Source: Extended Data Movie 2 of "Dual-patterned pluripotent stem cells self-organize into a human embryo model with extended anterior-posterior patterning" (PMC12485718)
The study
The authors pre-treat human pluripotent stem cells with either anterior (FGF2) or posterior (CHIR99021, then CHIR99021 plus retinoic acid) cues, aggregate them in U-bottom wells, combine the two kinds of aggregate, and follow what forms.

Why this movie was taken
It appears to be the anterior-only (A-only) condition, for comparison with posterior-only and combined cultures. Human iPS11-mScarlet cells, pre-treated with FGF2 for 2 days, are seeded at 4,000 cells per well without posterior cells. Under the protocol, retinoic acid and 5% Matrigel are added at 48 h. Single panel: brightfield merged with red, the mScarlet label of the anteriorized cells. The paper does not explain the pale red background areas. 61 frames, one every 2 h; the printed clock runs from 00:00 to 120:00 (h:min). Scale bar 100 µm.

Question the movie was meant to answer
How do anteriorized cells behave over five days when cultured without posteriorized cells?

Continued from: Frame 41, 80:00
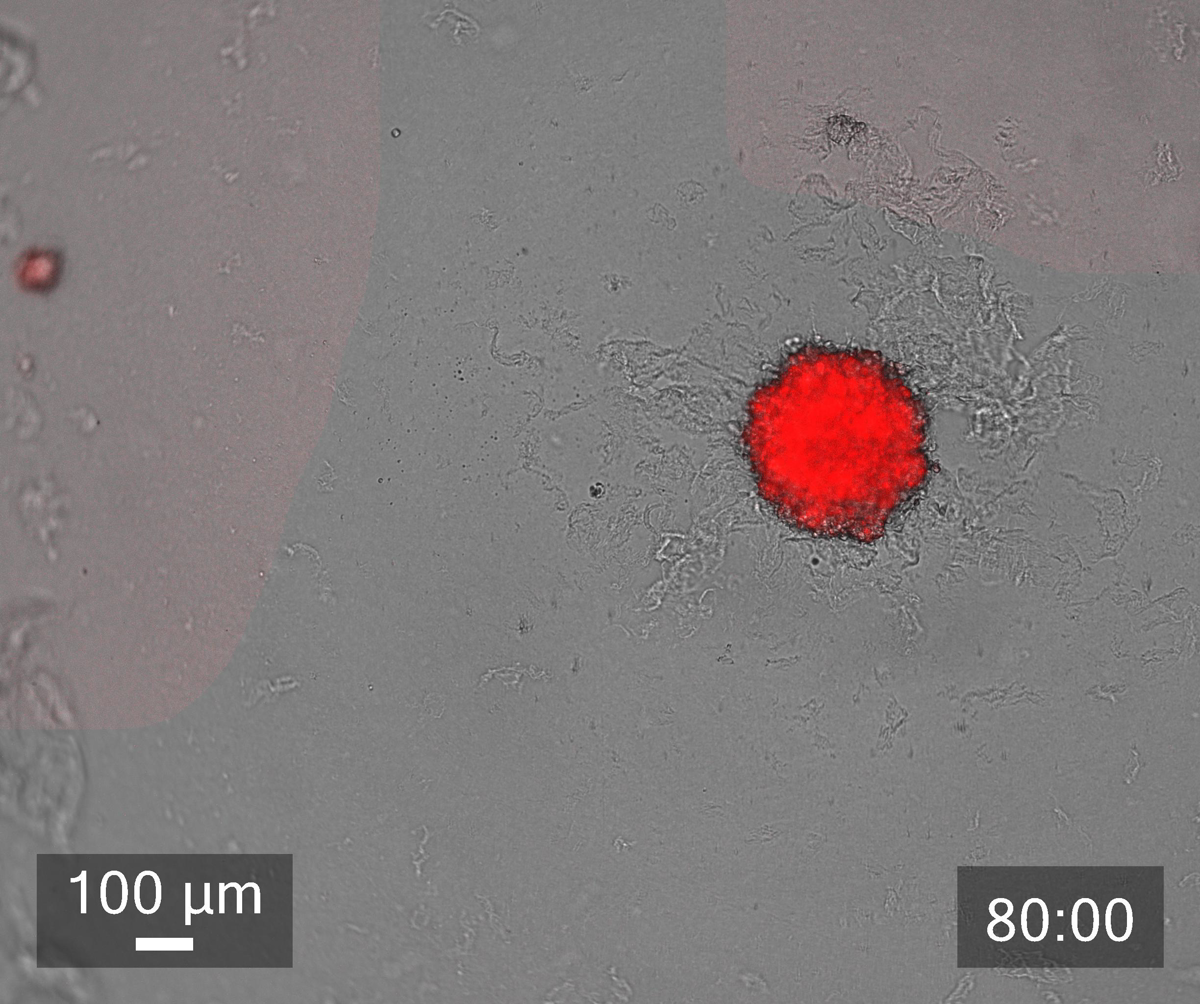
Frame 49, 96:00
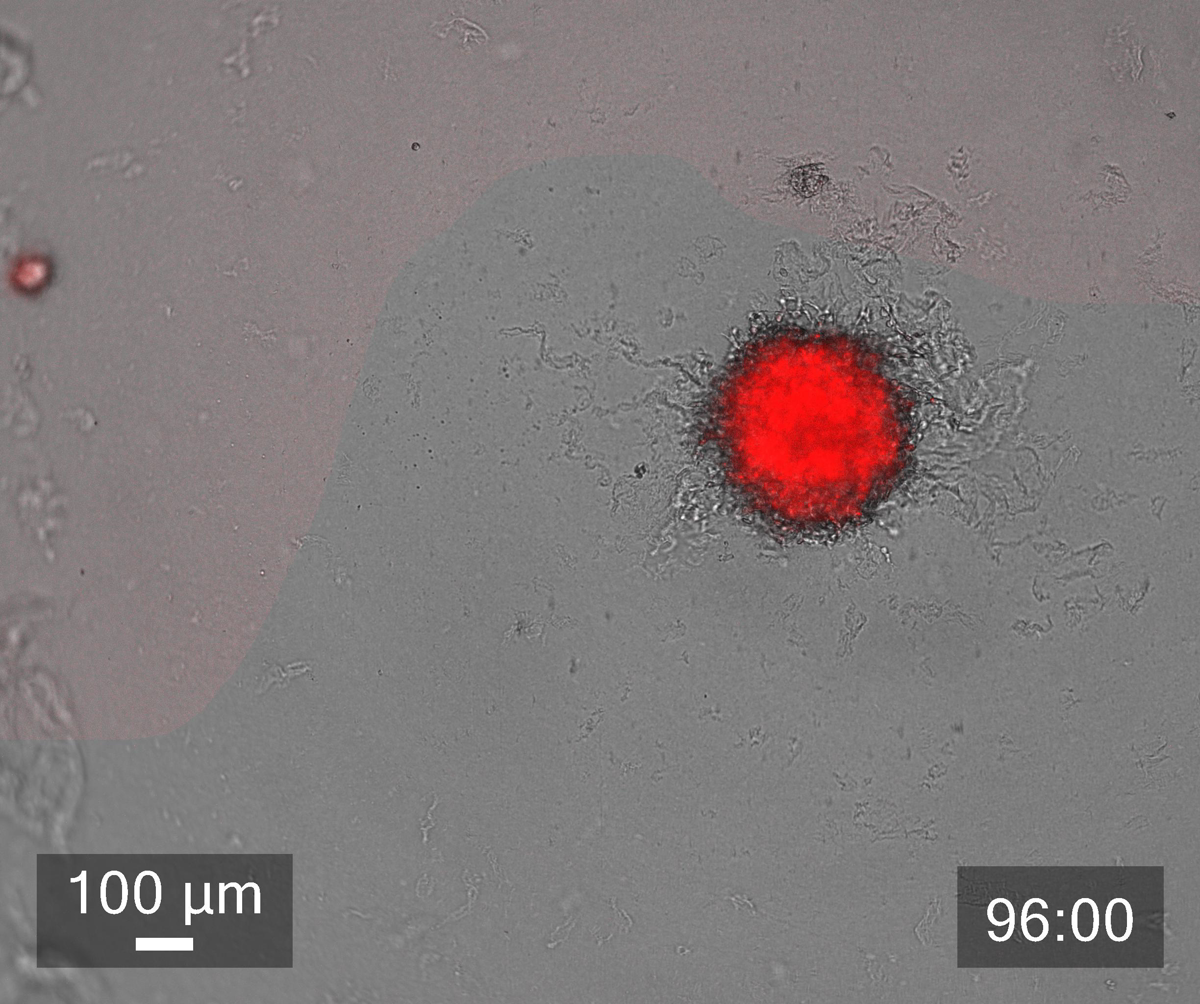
The anteriorized cells are probably engaging the matrix actively, pulling it in while surface cells begin to reach into it. The thickened rim becomes a fringe of short radial strands and bright, often drop-shaped bodies that grows gradually, with bright bodies most numerous from about 86:00 to 92:00. Including this rim, the tissue widens from about 355 to 405 µm. Some thin outer spikes and specks carry mScarlet, so part of the fringe is probably cell protrusions or escaping cells, not only the gathered matrix and dying cells I emphasized before. Aligned matrix and debris remain mixed in, and whether any strands are neurites cannot be told.

Inward movement continues. A dark rounded clump about 550 µm from the aggregate's centre ends up near 435 µm. It was a smooth, round body about 40 µm wide at 50:00 and has become granular and fibrous, so it is probably a loose cell clump caught in matrix rather than condensed matrix. A particle on another flank moves about 85 µm inward, while a distant labelled body barely shifts. Convergence from several sides that fades with distance supports traction over settling.

The dense labelled core stays near 330 by 340 µm. The blunt lobe flattens back by about 94:00, so it was local rearrangement, not an elongating bud. No axis or clear lumen has appeared.

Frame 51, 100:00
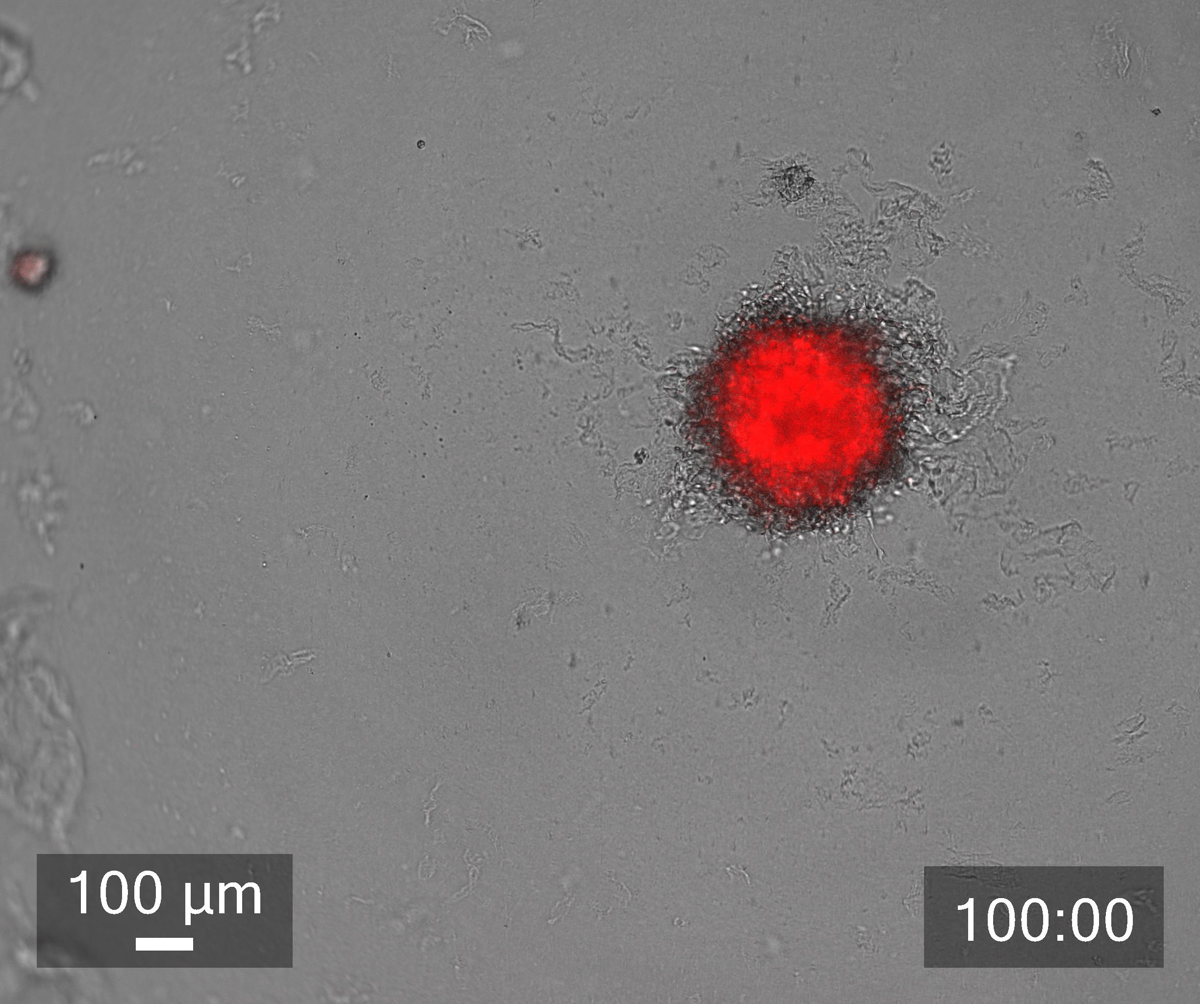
The anteriorized cells keep drawing matrix inward while their surface fringe thickens and spreads. Including the dark granular rim, the tissue widens from about 405 to 425 µm, although the bright core stays near 320–330 µm. Short radial strands and small bright bodies crowd most of the margin, and the dim mScarlet zone at the base of the fringe broadens slightly. This fits labelled surface cells reaching or crawling into gathered matrix, mixed with dying cells. On one flank a thin strand about 70 µm long with a widened tip now projects clear of the fringe. A small spindle-shaped body lay near the same place two hours earlier, so it is probably a cell or cell process, although it carries little mScarlet and aligned matrix remains possible.

Matrix pieces on opposite sides still creep inward, and the probable cell clump comes about 30 µm closer to the aggregate's centre, supporting continued traction. The aggregate itself drifts about 20–30 µm, perhaps tugged unevenly, with some stage drift. It remains round, without an axis or clear lumen.

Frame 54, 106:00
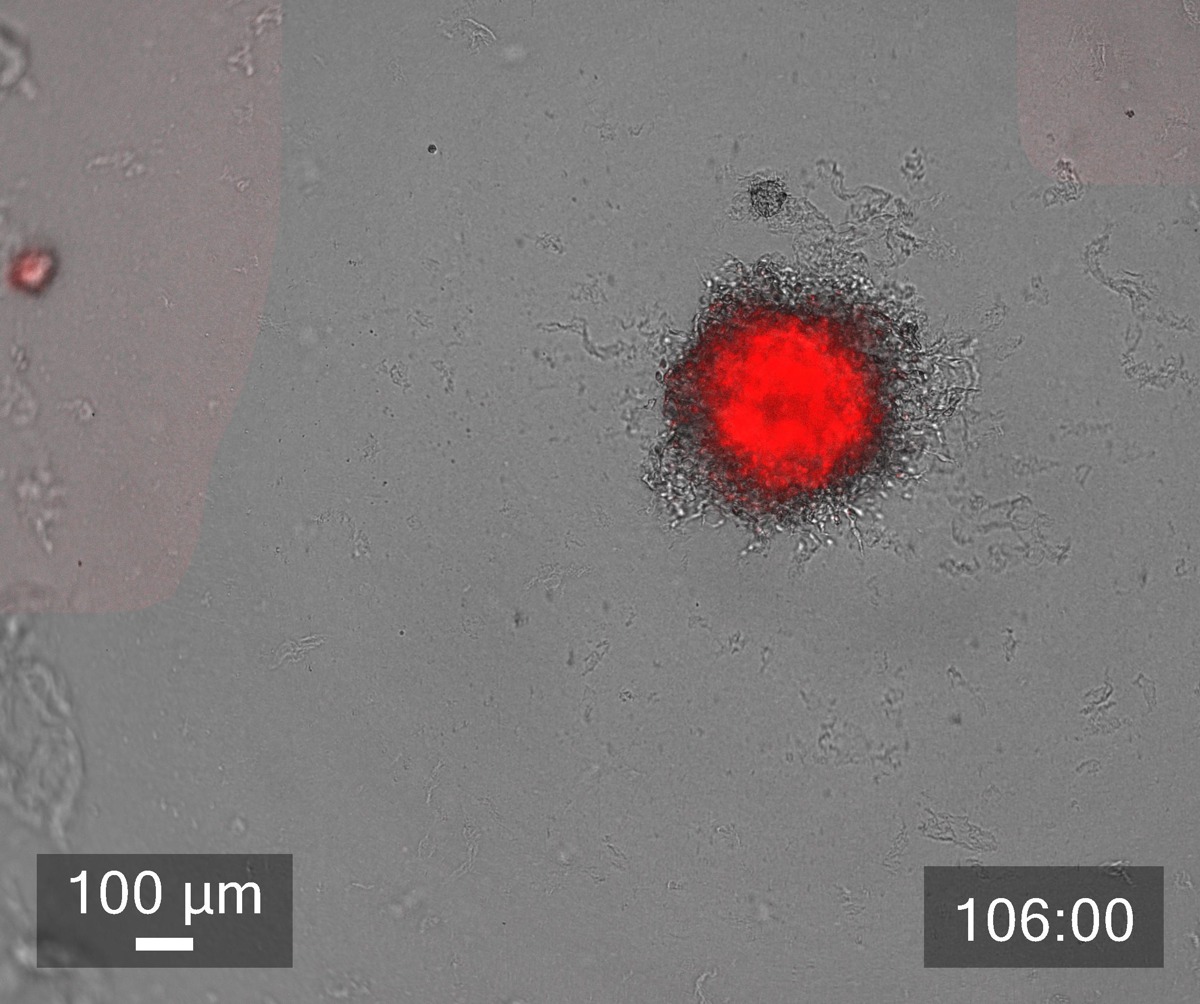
The anteriorized cells are probably spreading outward into the matrix they are pulling in, rather than elongating as one tissue. The fringe grows steadily: including it, the mean width rises from about 425 to 455 µm, with strands reaching farther, while the bright core stays near 330 µm. Around that core a dimmer, mottled mScarlet zone broadens, and labelled specks become much more numerous beyond it, with many more distinct radial strands. This fits surface cells loosening and crawling or extending processes, still mixed with matrix and dying cells; neurites remain possible but unproven. The isolated strand shortens by 102:00 and cannot be followed afterwards, but spindle-shaped and branched bodies, some with an mScarlet spot, appear on the same flank, so cells there probably extend and withdraw processes.

Inward movement continues on several flanks. The probable cell clump comes about 45 µm closer to the aggregate's centre and looks denser, with a mesh of dark fibres, while folded matrix on another flank is drawn into the fringe. The distant labelled body stays put. The tissue still shows no axis or clear lumen.

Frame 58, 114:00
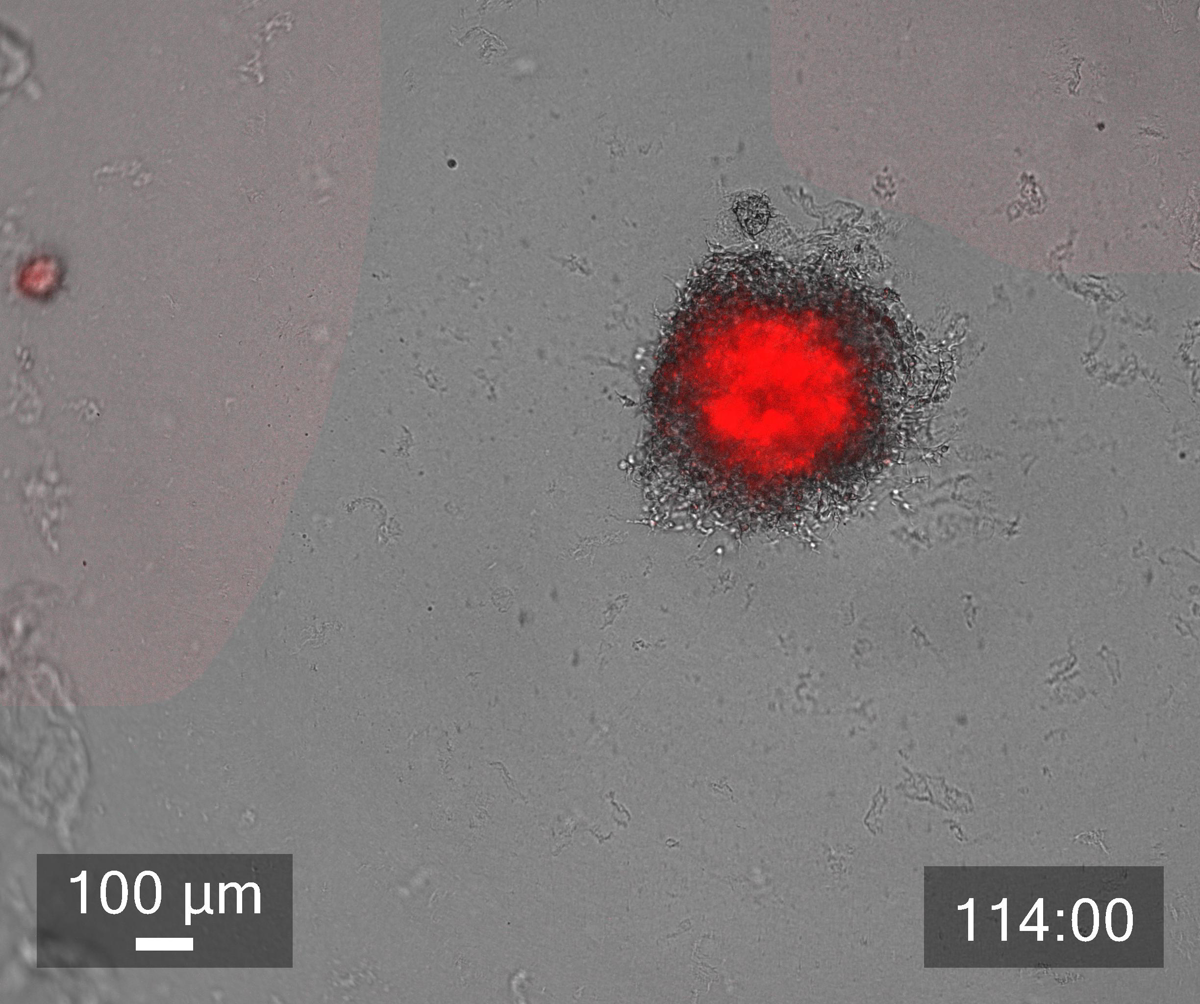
The anteriorized cells are probably filling the fringe they opened earlier while its front keeps advancing, and they are still hauling matrix in. The mean width including the fringe grows from about 455 to 495 µm, as the pale gaps between strands close progressively and a dense, mottled rim surrounds most of the core. Rounded cell outlines and more mScarlet specks appear in this rim. Cells moving or dividing into gathered matrix would explain this, though compacted matrix and dying cells may also add to it. Only the brightest centre narrows, by about 5%, and looks patchier, while the dim labelled zone around it widens slightly. That pattern suggests that labelled cells are moving outward and the core is thinning, rather than that mScarlet is simply fading, although focus changes could contribute.

Traction gains firmer support: material on several flanks moves inward by roughly 45–85 µm, and the probable cell clump comes about 50 µm closer to the aggregate's centre. Fine strands bridge the clump and the fringe around 110:00–112:00, and the clump then tapers toward the tissue, as if pulled or joined by cell processes. Bright round bodies beyond the rim are probably shed or dying cells. Still no elongation axis or clear lumen is visible.

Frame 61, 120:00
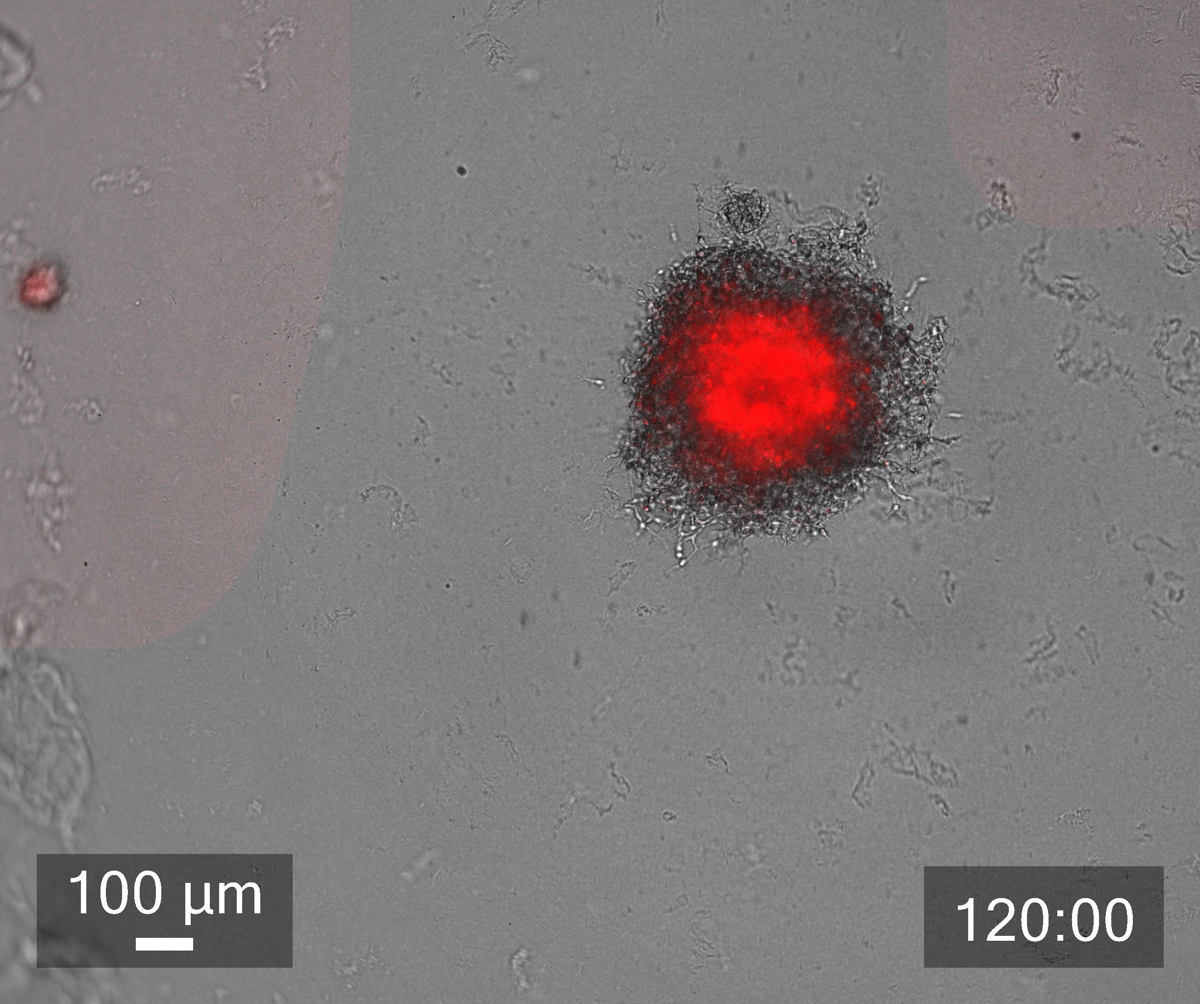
The anteriorized cells are now very probably invading the matrix on all sides, with more distinct processes or single cells at the front. Bright, branched strands emerge from one flank by 118:00 and sharpen by 120:00, while thin rods and spindle-like bodies project from or lie just beyond other flanks. The mean width including the fringe grows from about 495 to 525 µm. These shapes fit migrating cells or neurites, but the outermost ones show little mScarlet, so identity stays open. The dim, mottled mScarlet zone broadens around a slightly smaller bright core, and labelled specks lie well out in the rim, supporting outward-moving labelled cells rather than matrix and debris alone. Dimness need not mean lost expression, because the first loose cells also looked faint compared with the thick aggregate.

Inward movement persists: particles on opposite flanks end about 40 µm closer to the aggregate's centre. The probable cell clump gains only about 10 µm but looks looser and spikier, and a beaded strand beside it now reaches toward the fringe, perhaps cells or processes from either side.

Over five days without posterior partners, these cells compact, grow modestly, gather matrix and spread radially, without a sustained elongation axis or clear lumen. That fits a need for posterior cells to elongate, but only comparison cultures can establish it.

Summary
Anteriorized cells behave as an adhesive tissue that first minimizes its surface and later engages surrounding matrix. The loose disc, about 800 µm wide at 00:00, draws together to about 440 µm by 02:00 and a near-circular mass of about 275 µm by 24:00, probably through cadherin adhesion and actomyosin tension, helped by gravity. Cohesion survives probable handling near 24 h, and the aggregate widens only slowly to about 300 µm by 48:00. Probable Matrigel appears at 50:00, when retinoic acid was presumably added too. The aggregate then widens to about 330 µm by 60:00 as its surface becomes scalloped, and nearly stops widening. From about 64:00, and more convincingly by 80:00, matrix moves inward from several flanks, best explained by integrin-based traction. A radial fringe starts by about 80:00, thickens steadily, fills in by 114:00 and carries branched processes or single cells at 120:00, when the overall span exceeds 500 µm. mScarlet spreads outward with it: the dim labelled zone widens and labelled specks multiply, while only the brightest centre shrinks slightly.

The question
Cultured apparently without posteriorized cells, anteriorized cells compact, persist as a rounded tissue, grow modestly and, after probable Matrigel addition, pull in matrix and spread radially. They form no sustained elongation axis: the blunt lobe seen from 72:00 flattens by about 94:00, and at 120:00 the mass is still less than 10% longer than wide. Two companion movies look very different. The two-label culture, probably anterior plus posterior cells, is already about 900 µm long at 48:00, and the culture without mScarlet, probably posterior-only, elongates strongly after 50:00. This supports a role for posterior cells in elongation, but each condition is inferred and shown once, so replicates are needed. The movie answers the question clearly for overall shape and partly for behaviour: 24:00 and 50:00 show the round aggregate, 96:00 and 120:00 the fringe. It cannot reveal cell fate, and dense mScarlet signal could hide internal lumens.

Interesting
1. The tissue appears to move matrix several hundred micrometres away, gathering material before and during invasion. On one flank a matrix strand hardly moves against the well until about 72:00, then advances about 200 µm by 106:00, a late acceleration that settling alone would not readily give. Tumour spheroids in collagen also contract their surroundings (PMC7192581). I am fairly confident, though settling may contribute. Embedded beads, with β1-integrin or myosin II inhibition and a cell-free well, would test it.

2. The expanding rim looks weakly labelled, yet its mScarlet rises from 96:00 to 120:00. Outward-moving labelled cells in a thinner layer explain this simply, since single cells also looked faint at 00:00. The outermost processes show almost none, so thin neurites, transgene silencing or another fate, perhaps neural crest, remain possible; confidence in any fate is low. Confocal imaging with a nuclear reporter, plus TUBB3, SOX10 and cleaved caspase-3 staining, would separate these.

3. Widening quickens just after probable matrix addition, yet the fringe starts only about 30 hours later. Survival or proliferation may respond first, while invasion awaits differentiation or matrix build-up. The timing is reasonably clear, but the cause is not. Adding Matrigel, retinoic acid or fresh medium separately, with EdU labelling and timed additions, would test it.

